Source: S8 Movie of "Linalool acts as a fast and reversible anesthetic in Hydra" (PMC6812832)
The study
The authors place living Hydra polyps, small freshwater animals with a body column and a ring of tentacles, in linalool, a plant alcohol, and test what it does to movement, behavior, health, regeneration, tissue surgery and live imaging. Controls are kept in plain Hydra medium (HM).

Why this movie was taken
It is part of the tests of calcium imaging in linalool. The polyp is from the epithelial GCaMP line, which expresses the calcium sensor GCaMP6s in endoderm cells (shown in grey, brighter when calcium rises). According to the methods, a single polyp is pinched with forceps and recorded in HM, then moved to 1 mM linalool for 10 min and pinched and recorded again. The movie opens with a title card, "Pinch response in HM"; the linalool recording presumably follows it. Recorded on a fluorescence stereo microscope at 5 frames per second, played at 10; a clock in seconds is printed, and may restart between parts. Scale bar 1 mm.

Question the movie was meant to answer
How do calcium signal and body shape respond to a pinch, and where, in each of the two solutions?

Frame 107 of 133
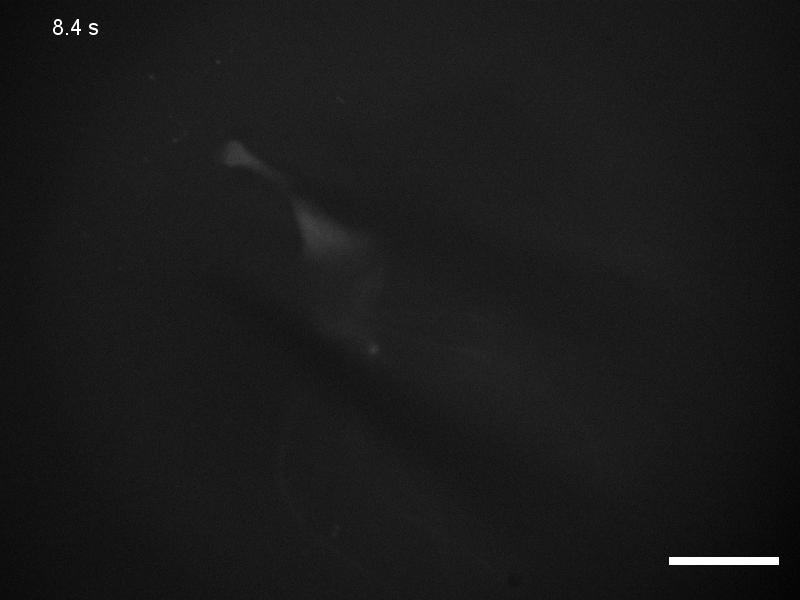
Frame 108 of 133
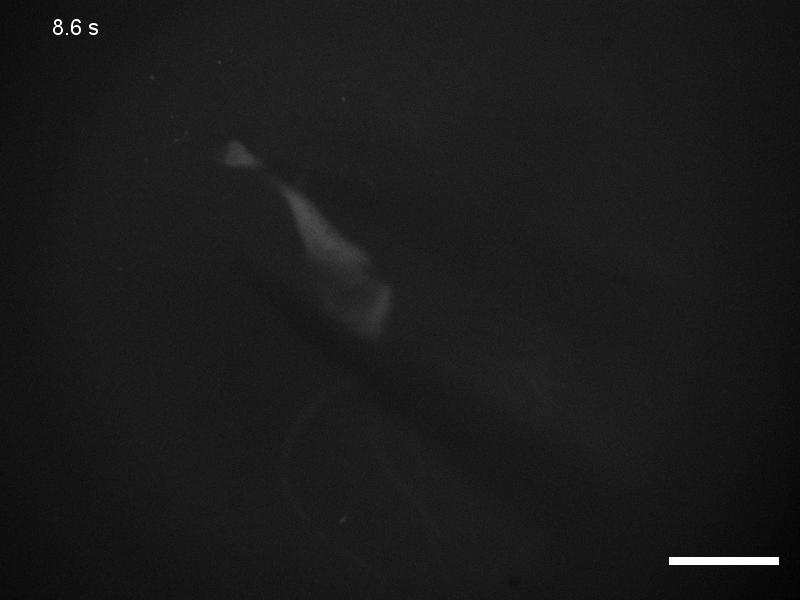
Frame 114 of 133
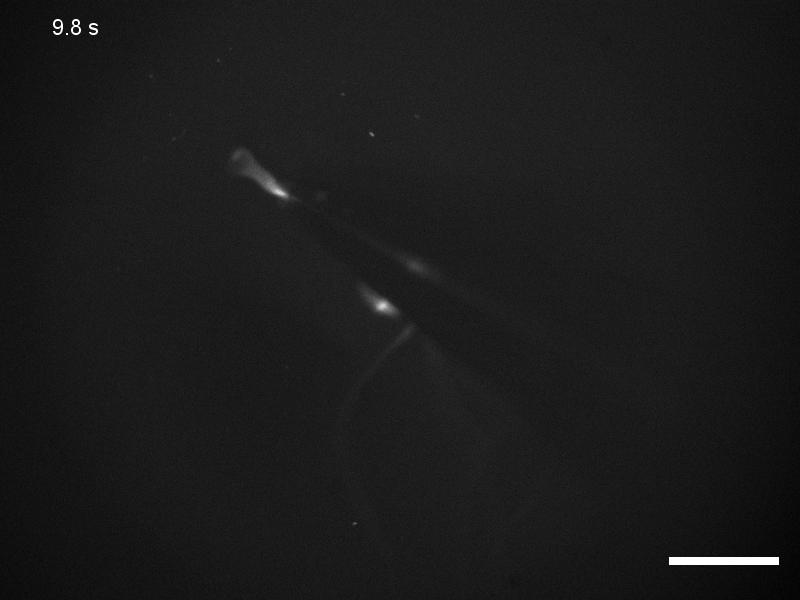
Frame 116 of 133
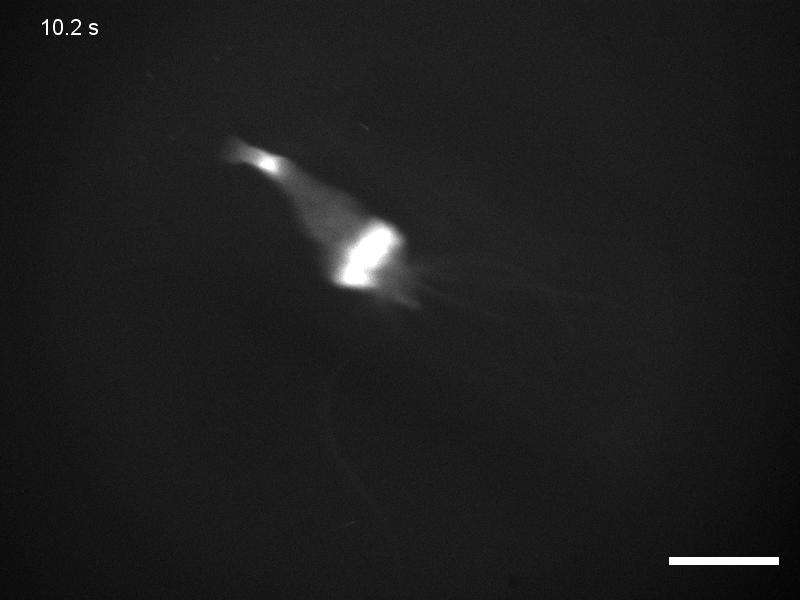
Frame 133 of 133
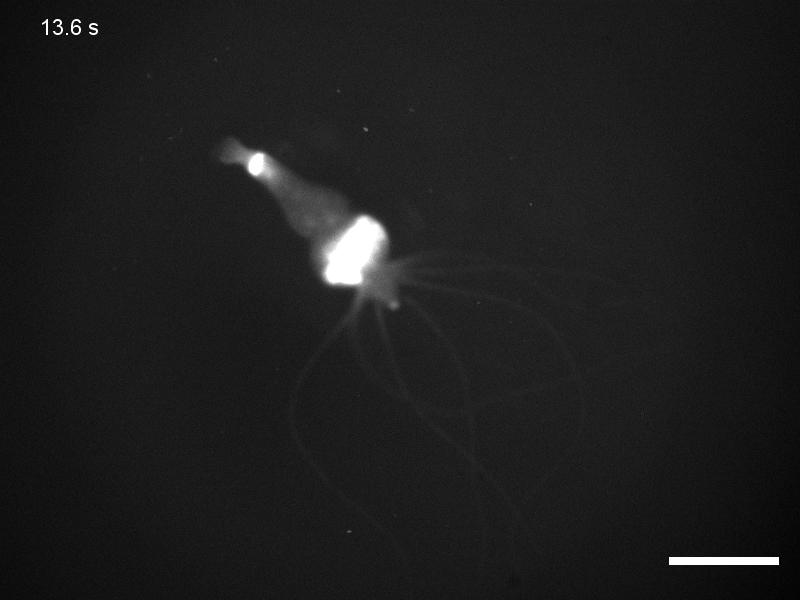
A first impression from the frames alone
Two independent calcium domains coexist in one polyp, with near-resting tissue between them. Seen: a second band appears about 0.4 mm from the foot at 9.8–10.2 s, while the upper band is still saturated. For more than 3 s the mid-column stays near its resting signal, and the foot and head stay dim. Established: Hydra epithelial cells are coupled by gap junctions and normally conduct excitation quickly. Inference: strongly active cells beside excitable neighbours without recruiting them implies that linalool blocks regenerative conduction or cell coupling while local calcium rises survive. Because pinches at both ends stay local, grip site alone is a weak explanation.

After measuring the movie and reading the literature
Two pinches, two local calcium bands under linalool
In one Hydra polyp treated with linalool, two forceps grips left two separate bright calcium bands with near-resting tissue between them, as expected from the authors' own statement that calcium rises only at the pinch site; the newer band also crept slightly into its neighbours before the movie ended.

What cannot be answered here comes first. No other opened movie images calcium during a pinch, and nothing in the movie measures cell coupling or voltage. The calcium evidence is one animal: two grips in linalool that formed bands, and one pinch in plain medium.

In plain medium, the pinch near the foot end is followed within about 0.6 s by calcium along the whole column. In linalool, both grips stay local. The first leaves a band below the head. The second closes on the stem near the foot, and a second band appears there while the first is still bright. Between them, tissue reads 73-76 grey levels, close to the 57-77 of unpinched column, with a slight rise of 0.74 levels per second. Both bands are clipped, so their amplitudes are unknown.

The first reader's observation therefore holds, but the two domains follow grip position. The question is why the tissue between is not recruited.

They are not quite static either. Late in the movie the lower band's inner edge moves about 0.09 mm in 1.6 s, on 9 of 10 parallel lines, while most of the foot-side edge stays put; brightening of a fixed shape does not reproduce this. Against a simple wave, the same edge stood still or retreated slightly until about frame 125, and the upper band behaves inconsistently. Slow signalling, delayed damage and local stretch all remain possible.

The best explanation is a local mechanical calcium rise without the fast column-wide response. That linalool stops conduction is an inference. It is helped by the loss of pinch contraction in nerve-free polyps, which points to an epithelial step. Gap-junction block is plausible, since heptanol removes the pinch response in normal and nerve-free Hydra, but reduced excitability would look the same here. Fatigue from the earlier pinch is less likely but not excluded: the paper's 18 of 18 recovery result used contraction, in other animals.

The source paper already states the central finding: calcium only at the pinch site in linalool, and column-wide in plain medium. Of the figures and supplements opened, none plots it. What remains new is a measurement of the gap and one late, slow edge in one band. A single calibrated press, imaged unsaturated for a minute with dye coupling and washout, would settle whether that edge is signalling. Interest is low.

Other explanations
1. Gap-junction block as the specific mechanism (about 0.25). For: 0.06% heptanol abolishes pinch contraction in normal and nerve-free Hydra. Against: coupling was not measured; the lower band still extends late.
2. Reduced excitability or raised threshold with coupling kept (about 0.35). For: slow local extension without fast spread. Against: no voltage recording.
3. Local crush or membrane damage feeding the bands (about 0.4 as a contributor). For: bands sit at grips, saturate and persist for seconds. Against: does not explain the HM response.
4. Fatigue or injury from the earlier HM pinch (about 0.1-0.15). For: same animal, fixed order. Against: contraction returns in 18 of 18 polyps after 5 min in HM (S2 Fig), but those were other animals, after linalool, scored by shape and not calcium.
5. Saturation, scatter or tissue bunching as the whole signal (about 0.05). Scatter may add to the skirts; one-sided growth argues against it for the lower edge.

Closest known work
Nearest: PMC6812832 (source, opened), same movie and same conclusion. Left as new: only the measurement of the quiet gap and of the late one-sided edge growth in 1 band.
PMC3882753 (opened): heptanol abolishes pinch contraction in normal and nerve-free Hydra, assigned to epithelial gap junctions; no linalool, contraction scored and not calcium.
PMC8324302 (opened in passages): endodermal calcium response to local pressure, faster than passive calcium diffusion, attributed to electrically coupled cells; no linalool in the passages read.
PMC7452734 and PMC9409107: seen in search only, not opened.

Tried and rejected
Brightening of a fixed shape as the cause of the edge growth: rejected for the lower band. Bulk tissue motion: mid-column texture shift 0.15 px or less, though strain inside the saturated band cannot be seen. Steady wave from the grip onward: rejected, since the edge stood still or retreated until about frame 125. Same growth in the upper band: not established (mixed). Upper-band tracking between grips dropped for drift. HM versus linalool absolute brightness dropped: resting integrated signal 1.22 against 0.53 million. Literature searches surfaced no other paper on local calcium in anesthetised Hydra.

